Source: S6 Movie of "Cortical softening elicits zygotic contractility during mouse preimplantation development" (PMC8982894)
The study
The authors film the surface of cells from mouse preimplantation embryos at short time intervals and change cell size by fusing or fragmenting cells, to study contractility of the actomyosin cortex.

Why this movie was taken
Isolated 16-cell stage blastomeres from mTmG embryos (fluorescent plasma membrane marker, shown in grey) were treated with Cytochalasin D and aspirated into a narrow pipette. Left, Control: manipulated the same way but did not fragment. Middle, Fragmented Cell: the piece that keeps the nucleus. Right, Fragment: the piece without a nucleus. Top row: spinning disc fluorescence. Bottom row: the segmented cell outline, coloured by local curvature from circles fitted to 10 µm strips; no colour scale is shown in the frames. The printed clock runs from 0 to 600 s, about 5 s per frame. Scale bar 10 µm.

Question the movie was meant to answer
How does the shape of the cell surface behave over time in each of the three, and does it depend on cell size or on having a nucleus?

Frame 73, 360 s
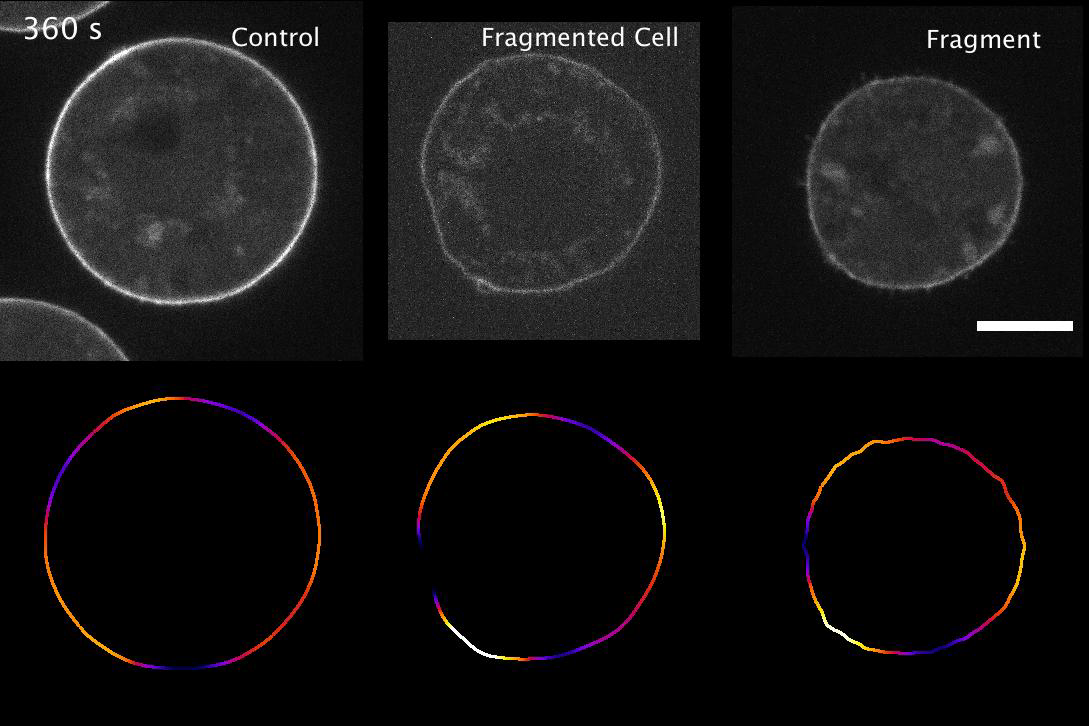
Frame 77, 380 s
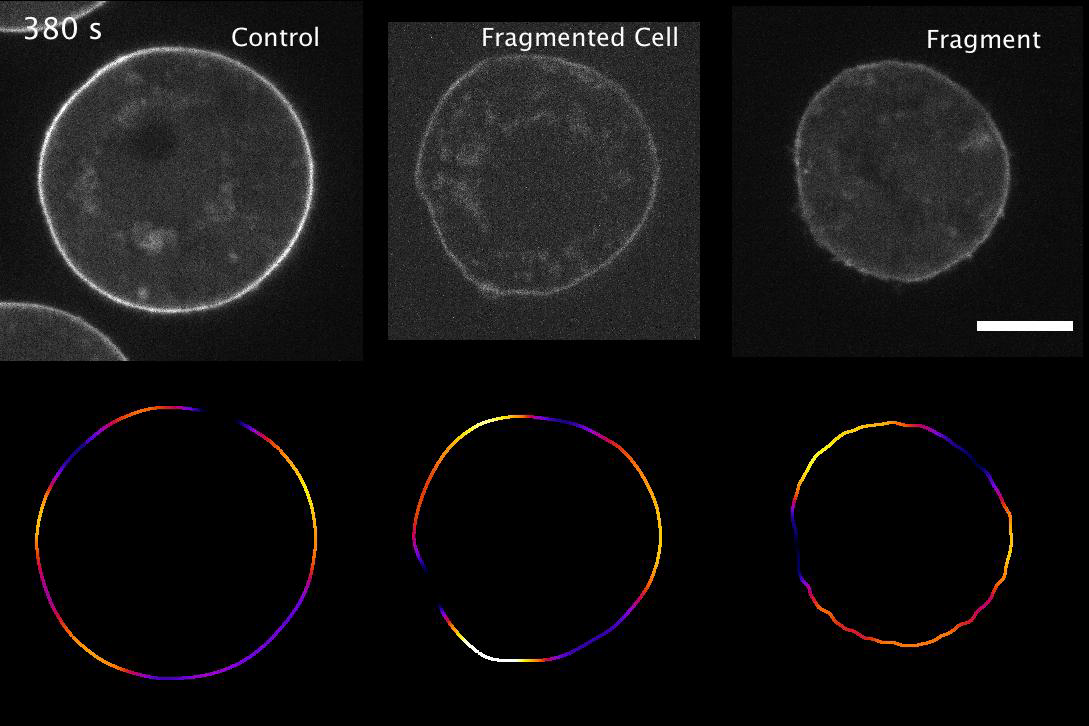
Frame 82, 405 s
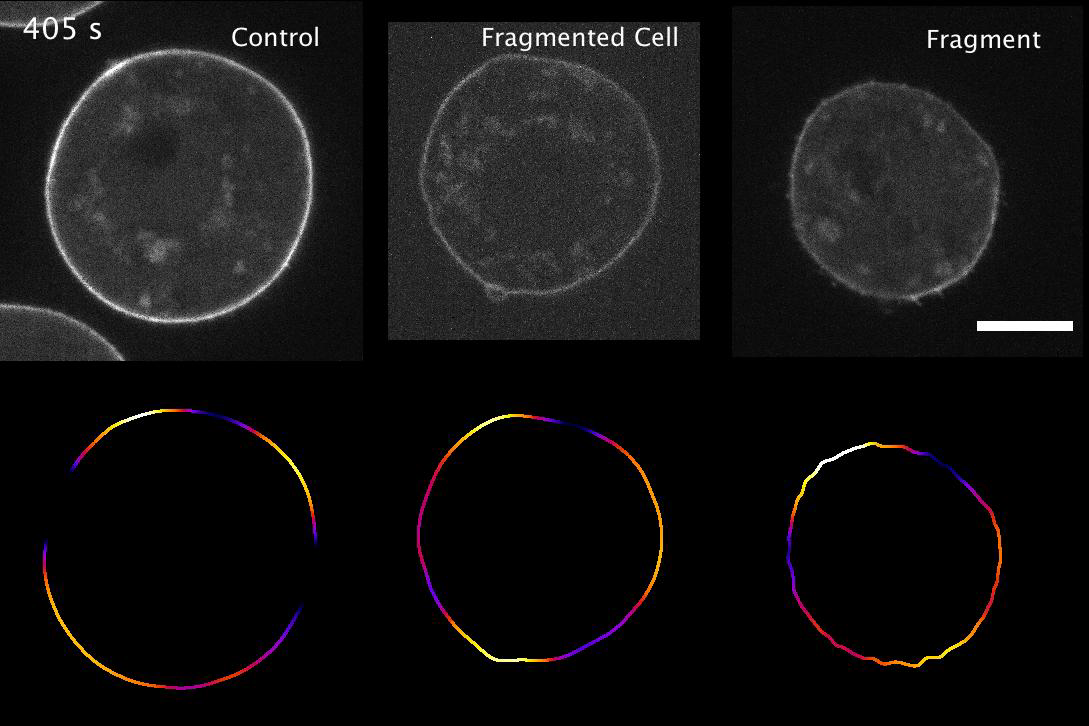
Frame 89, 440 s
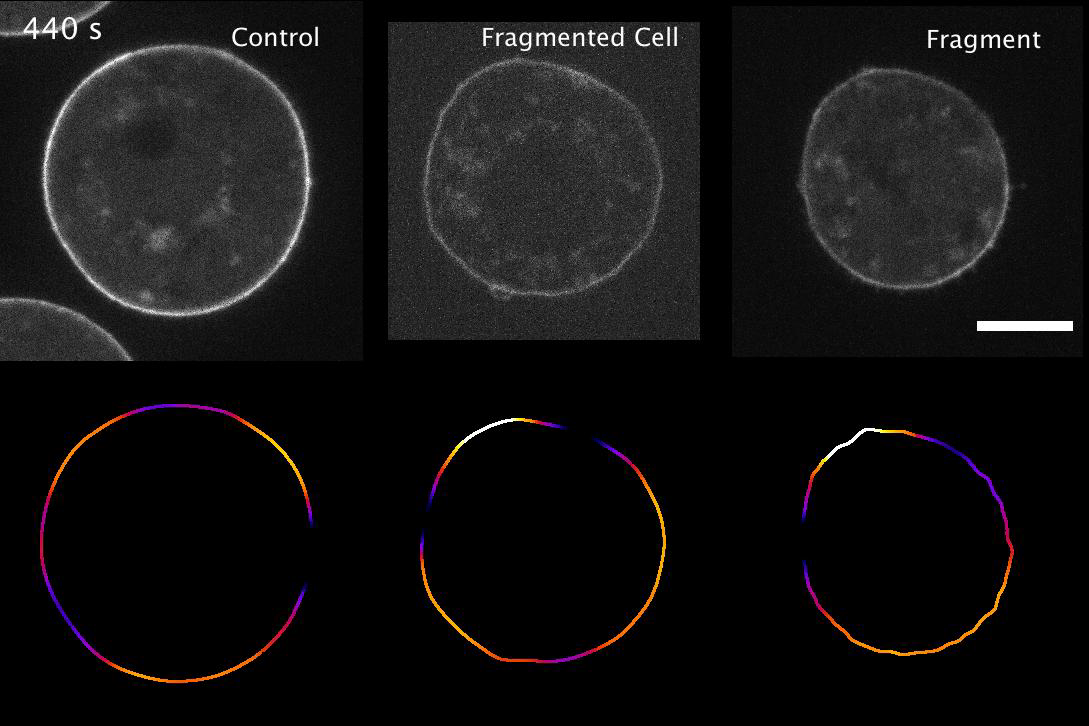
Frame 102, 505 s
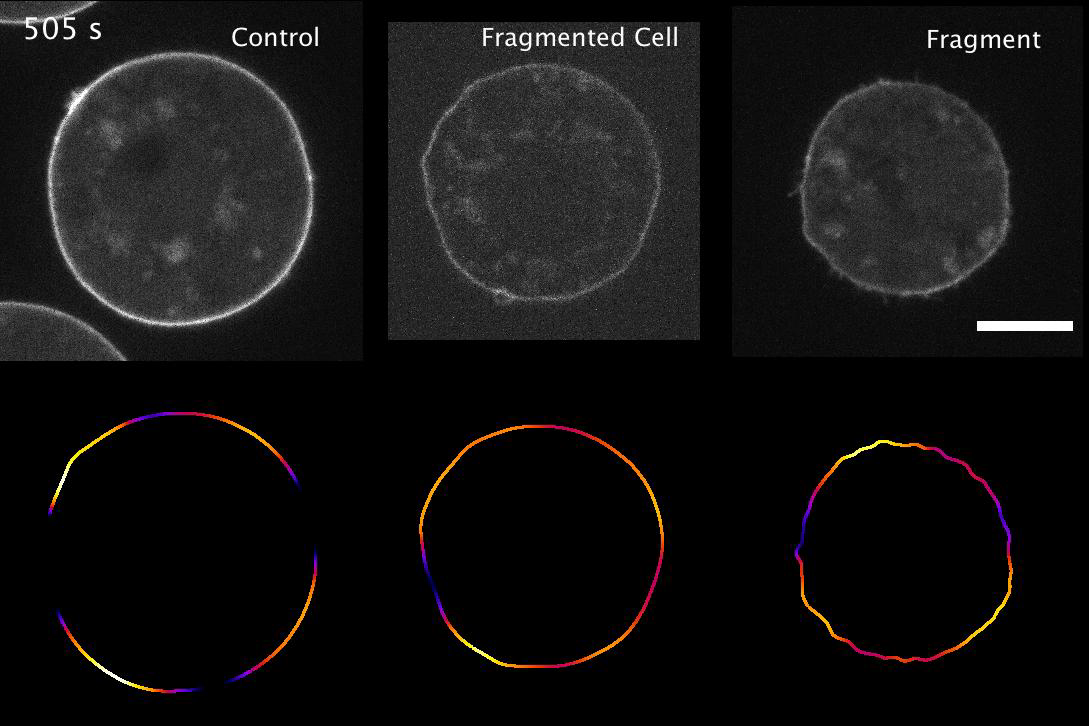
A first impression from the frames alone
One flank contracts repeatedly at uneven intervals and is slightly dented during the strongest episode. Seen: this flank flattens from about 200, 320 and 495 s. Around 360-390 s it looks slightly dented, with a pointed corner above it at 390 s, and it refills by about 405 s. From mechanics: a pressurised surface under even tension in both directions stays convex. An in-plane dent therefore needs strong line-like or directional tension, with the surface curved the other way out of plane, or an inward pull. Inference: the actomyosin here may form a band or partial ring, like a failed furrow, rather than an isotropic patch. The site may be pre-marked, possibly by a fragmentation scar. A single repeated wave does not explain either the recurrence or the dent.

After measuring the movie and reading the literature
A cell flank repeatedly contracts and briefly caves in
In one trimmed mouse embryo cell, the same stretch of surface pulled inward four times in ten minutes and became slightly hollow in two of them, which fits the already known contraction waves better than a special contractile band, although the cause was not tested.

Isolated mouse blastomeres show periodic contractions that flatten the surface as they pass. The first reader noticed that one flank of the trimmed, nucleus-containing cell flattens repeatedly and once looks dented, and proposed a band or partial ring of actomyosin, perhaps at a fragmentation scar. That cause cannot be tested here: there is no myosin signal, no volume and no second comparable cell.

The observation holds for this one cell. I traced the membrane in all 121 frames. The flank is pulled in four times, at 145, 235, 370 and 515 s, by 0.5-0.7 µm, always within 158-166°. Three of the four flatten over 10 µm, matching the reader's times. Two of the four dent over 6 µm: curvature is negative at 335-400 s, reaching -0.064/µm against noise of 0.009, and more weakly at 495-535 s. The dent is only 0.25 µm deep. The authors' outline shows the first dent but hardly the second, and a 10 µm window shows neither. Stable radius and bleb position argue against focus change or rotation.

The dent is not special to this flank. The enucleate Fragment forms one of similar depth at 250-265 s, also beside a corner; the Control has none. Shallower negative patches occur elsewhere on the same cell. Evidence for a marked site depends on the test: depth-weighted clustering gives p = 0.0025, but 0.67 once the average shape is removed, and unweighted clustering gives 0.52. A preferred site is neither shown nor excluded. Nor does a dent demand line-like tension: pressure fixes only the sum of the two curvatures, and real furrows can start in unaligned networks. The bleb lies about 10 µm away and nothing identifies it as a scar.

The best account is a strong episode of the known contractions (about 0.6). The authors call flat stretches the passing wave. Some measurements go against it: two of three intervals (135 and 145 s) exceed the periods plotted for fragmented cells, the flank shows no clear travel, and the neighbouring corner creeps at about 0.08 µm/s rather than 0.4-0.5 µm/s. A stationary pulsing patch (about 0.2) or the neck of a small bulge (about 0.15) remain possible.

The nearest paper is the source itself. In the figures and passages I opened it does not report dents or fixed sites. What is left as new is a small shape detail in one cell. A myosin reporter in fast volumes across several fragmented cells would decide.

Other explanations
1. Site-marked, stationary contractile patch, including a band or partial ring (scar, old furrow). Probability about 0.2, of which a band or ring is a small part. For: 4 of the 5 deepest retractions of this cell lie within 8°; scan p = 0.0025 with angles randomised; zero lag within 150-170°. Against: p = 0.67 after subtracting the time-averaged shape (conservative, since repeated contraction itself lowers that average); unweighted clustering p = 0.52; 1 cell, post hoc. The bleb is about 10 µm from the dent and nothing identifies it as a scar. Membrane brightness at the flank is unchanged (0.96-1.00 of median), so no sign of folding. Band shape and myosin: not testable.
2. The dent is the neck of a small neighbouring bulge or corner. Probability about 0.15; may act together with the main explanation. For: the main dent here and the deepest dent in the Fragment sit beside a corner, and radius at 175-180° is up to about +0.3 µm at 380-395 s. Against: the flank itself retracts 0.5-0.7 µm, and did so at 235 s without a sustained dent.
3. Focus, rotation or tracing artefact. Probability about 0.05. Against: stable radius, steady bleb angle, 14 consecutive frames, visible by eye, present in the authors' outline. A single optical plane cannot fully exclude tilt.
Mechanics: the reader's premise is not sufficient. Even tension fixes only the sum of the two principal curvatures (Laplace law, established), so a band-like zone of higher but direction-independent tension can form a saddle. PMC5673306 reports furrows starting in a randomly oriented network. Line-like tension is not required; this is an argument, not a measurement here.

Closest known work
Nearest: PMC8982894 (source, opened): same cells, flattening and period class. Left as new: in 1 cell, 4 retractions at one place and a sub-10-µm inward dent in 2 of them.
PMC5636809 (opened at passages): starfish oocyte surface contraction wave is a travelling flattened band of myosin contractility, measured by outline curvature; one large wave, not repeated pulses at one site.
PMC5673306 (opened at passages): furrow ingression starts from randomly oriented actin; inward bending without aligned filaments; dividing human cells.
PMC8096435 (opened by keyword): mouse Myh9/Myh10 mutants; returned passages held nothing on recurrent sites.
PMC5532237 (abstract only): Dictyostelium blebs favour concave regions; not repeated contractions.

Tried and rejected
Travelling-wave index per spatial mode: mixed signs in all three outlines; did not separate standing from travelling. Clustering of all minima within ±15°: p = 0.52 Fragmented Cell, 0.66 Control, 0.95 Fragment. Depth-weighted scan: p = 0.0025 raw, 0.67 after removing mean shape. Membrane brightness as a sign of folding: no change. Neighbour lags: weak beyond 150-170°, no velocity claimed. s019 for a second fragmented cell: not resolvable. Five-micrometre window: too many negative patches to be selective.

